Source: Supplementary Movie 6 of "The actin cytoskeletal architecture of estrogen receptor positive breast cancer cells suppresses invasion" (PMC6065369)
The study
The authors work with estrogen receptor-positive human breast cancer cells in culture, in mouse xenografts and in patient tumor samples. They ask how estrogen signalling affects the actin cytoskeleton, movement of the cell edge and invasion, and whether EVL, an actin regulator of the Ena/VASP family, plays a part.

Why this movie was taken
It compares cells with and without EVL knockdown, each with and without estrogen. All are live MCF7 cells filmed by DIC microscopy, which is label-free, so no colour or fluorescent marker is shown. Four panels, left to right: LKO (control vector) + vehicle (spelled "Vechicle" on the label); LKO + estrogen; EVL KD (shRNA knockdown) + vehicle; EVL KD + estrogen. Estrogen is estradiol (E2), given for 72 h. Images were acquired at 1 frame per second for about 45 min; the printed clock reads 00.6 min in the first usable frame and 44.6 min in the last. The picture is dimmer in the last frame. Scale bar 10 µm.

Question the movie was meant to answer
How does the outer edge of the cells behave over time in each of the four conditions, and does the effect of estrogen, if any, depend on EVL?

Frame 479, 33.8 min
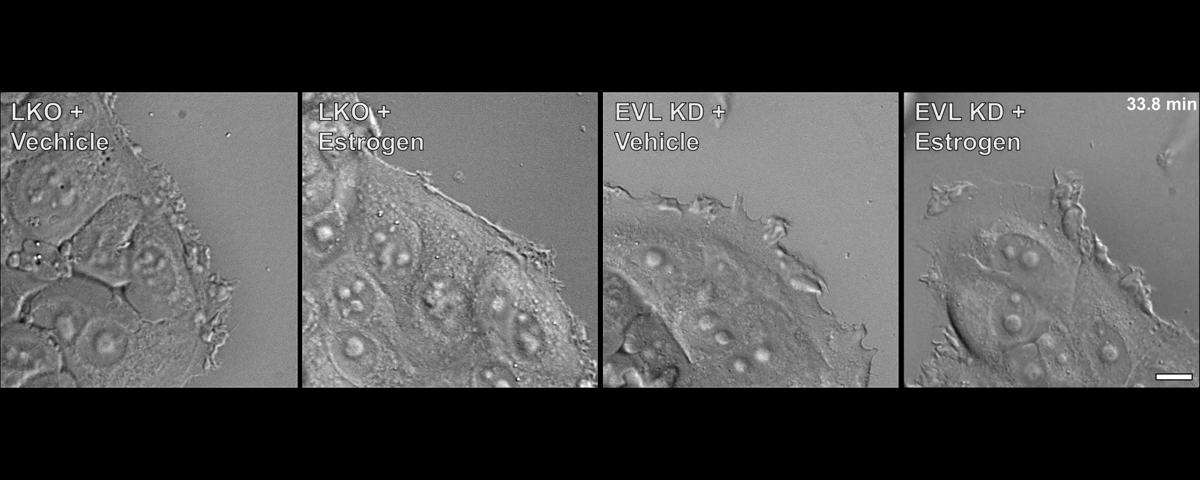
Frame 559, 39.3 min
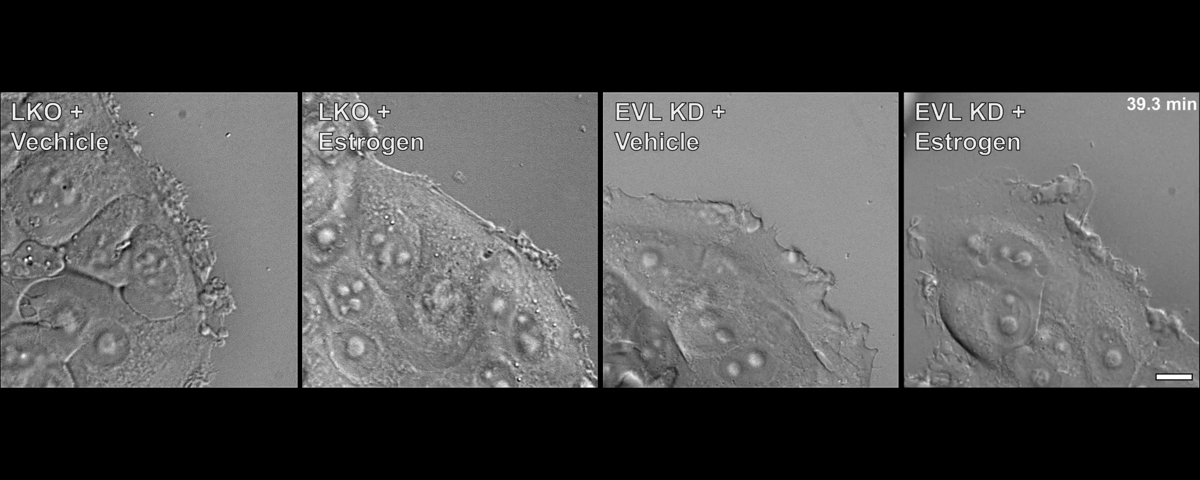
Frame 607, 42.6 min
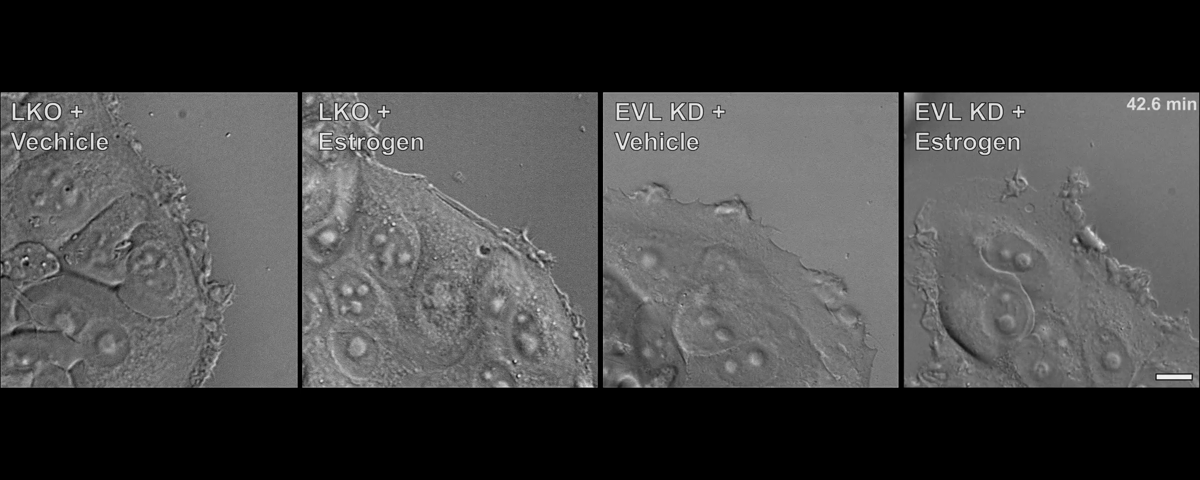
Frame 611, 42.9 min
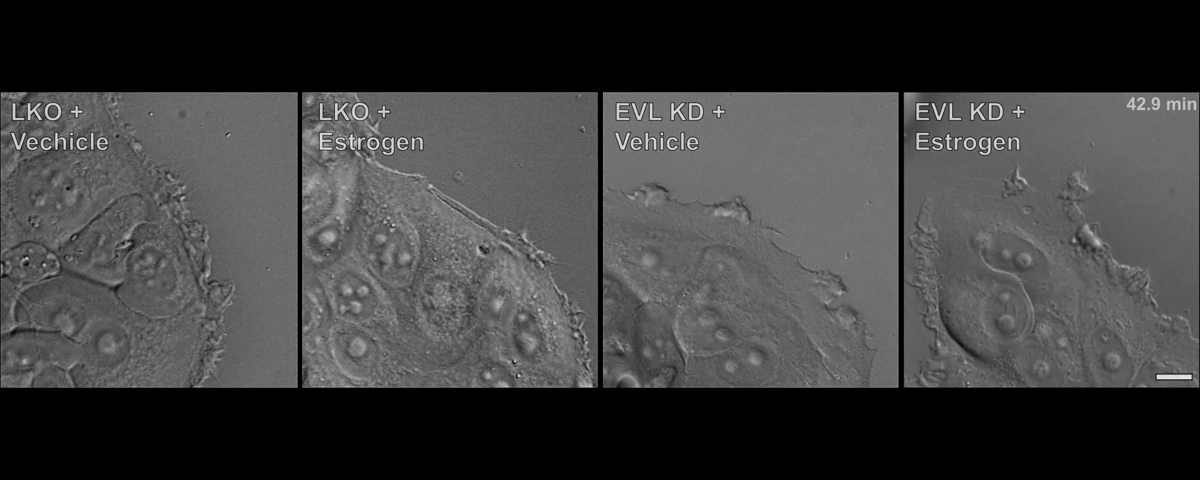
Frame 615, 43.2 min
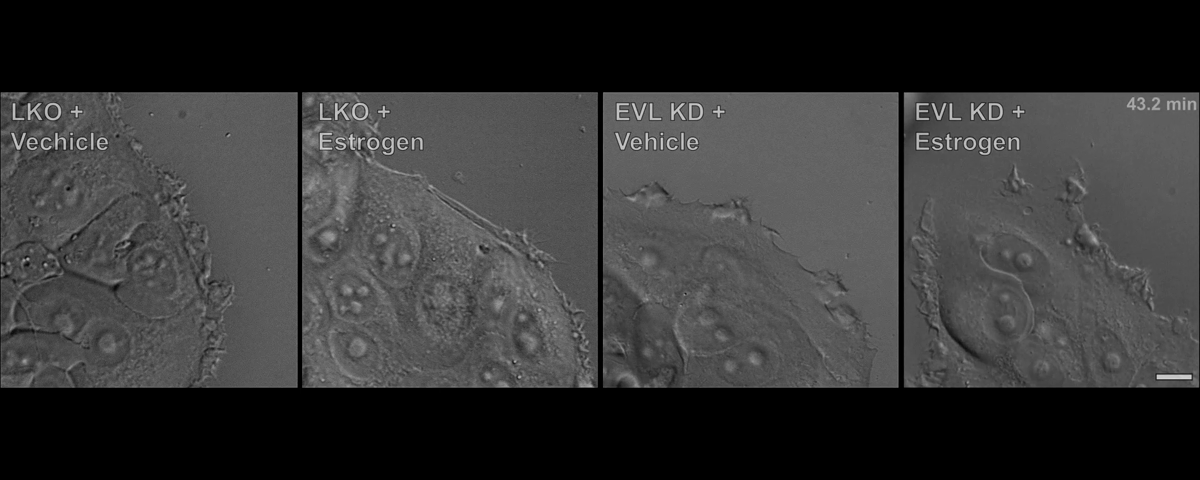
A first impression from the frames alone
Ruffle collapse releases round vesicles, two of which merge. Seen and tracked in the notes: a cup rounds off, separates and tightens inward (about 35.4 to 36.4 min); later, two vesicles leave a ruffle base, touch, and become one larger vesicle (42.0 to 42.6 min). Established: closing ruffles can form macropinosomes, which fuse and shrink. Inference: these are macropinosomes, so vigorous ruffling without spreading may feed fluid and membrane uptake. This functional outcome is not raised in the background.

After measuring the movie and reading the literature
Ruffling breast cancer cell forms, merges small vesicles
At the restless edge of one group of EVL-depleted, estrogen-treated breast cancer cells, one membrane cup rounded up into a small vesicle, and one pair of vesicles left by a ruffle joined into a single larger one, which looks like ordinary cell drinking but was not tested with a tracer.

No tracer, z-stack or inhibitor is available for this movie, so fluid uptake itself is untested. The observation is real, but its base is small: one cup and one merging pair, in one field of the EVL knockdown plus estrogen panel.

The cup is attached to the corner ruffle at frames 495-503, separates at about 505-511 and is a small round body by 517-519, visible for minutes afterwards. The pair lies under the left end of a later ruffle and is left behind as that ruffle withdraws. The two touch at 597-599, form a peanut at 601, an oval at 603 and one larger circle from 605. The fused radius, 4.65 px, lies between the values expected for conserved volume (4.45) and conserved area (4.91), then falls to 4.3-4.4. Overlap in projection would not do this. A third, smaller vesicle beside the pair disappeared earlier and is unexplained.

DIC shading helps identify the content. By eye, nucleoli of this panel are bright at upper right and the vesicles at lower left, so the vesicles look lighter than cytoplasm, as fluid would. The cup rim still has dense shading at 505-511, so part of its reported shrinkage is a change from wall to lumen. Some evidence is weaker: fits gave the dense sign for the older vesicle at 451-481 and for the small partner at 593 and 597, and the panel-wide census found as many dense as light tracks (51 and 49). Behind the ruffle, 15 of 20 automatic tracks moved inward by more than 0.3 µm, 5 hardly moved and none moved outward; these were not hand-checked.

Macropinocytosis is the best reading of the cup and the pair, about 0.85. A sealed, fluid-filled lumen is inferred.

The wider claim, that ruffling without spreading feeds uptake, is not supported. Panels differ in focus, grain and apparently shear direction, so counts cannot be compared across conditions. Fusion was seen in none of the three other movies opened, and possible ruffle-base bodies in one, eGFP cells with fulvestrant, hinting that EVL knockdown is not required.

The source paper measures ruffle number and speed; its text, Supplementary Fig. 4, Fig. 5 and review file, as searched or viewed, show nothing on vesicles. Macrophage light-sheet work already describes closure at the ruffle base, detachment and fusion. Loss of Evl and VASP lowers dextran uptake in dendritic cells, against the simple idea of less EVL, more drinking. Only the setting is new. A dextran pulse in all four conditions would test the rest.

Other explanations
(1) Overlap in projection: rejected for the one pair, which becomes a stable larger circle; about 0.02. 
(2) Lipid droplets or dense granules: visible shading is opposite to nucleoli and the objects arise at ruffles, though some fits gave the dense sign; about 0.04. 
(3) Unsealed cups or surface pits: not excluded without a tracer; bodies lasting minutes away from ruffles make it less likely; about 0.07. 
(4) Debris or blebs: debris crosses at f509-515, out of focus and gone in seconds; about 0.02. 
(5) Effect specific to EVL KD + estrogen: cannot tell; one field per condition, with panels differing in focus, grain and apparently DIC shear direction.

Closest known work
Nearest, PMC8355319 (opened by passages): lattice light-sheet of macrophages; ruffles collide or curl, become spherical at the base, detach, move, and adjacent macropinosomes fuse. Same sequence; differs in cell type, 3D fluorescence and PI3K tests. New here is only the setting (one field of ER+ MCF7 cells with EVL knockdown and estrogen). 
PMC9581539 (opened by passages): Evl/VASP double-knockout immature dendritic cells take up much less 70 kDa dextran; this runs against assuming that EVL loss raises uptake, though cell type and genotype differ. 
PMC4472846, PMC2966440 (abstracts only): macropinosomes arise from constitutive ruffling or folding ruffles. 
PMC1972531 (abstract only): ruffling and invasion of MCF-7 variants. 
PMC2946563 (abstract only): Ena/VASP in dorsal ruffling. 
No report of estrogen or EVL controlling macropinocytosis in ER+ cells turned up in searches 25 and 39.

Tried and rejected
The first census gave no output, probably a timeout. The rerun gave light-polarity / dense-polarity tracks of at least 5 sampled frames: LKO+V 9/13, LKO+E2 10/47, KD+V 30/20, KD+E2 49/51. Rejected as a condition effect: some long tracks sit on nucleoli, the LKO panels are grainier, and the polarity template is not validated outside KD+E2, where nucleoli scored about equally with both signs. Radii from fits with the unstable sign were not used for the fusion estimate.

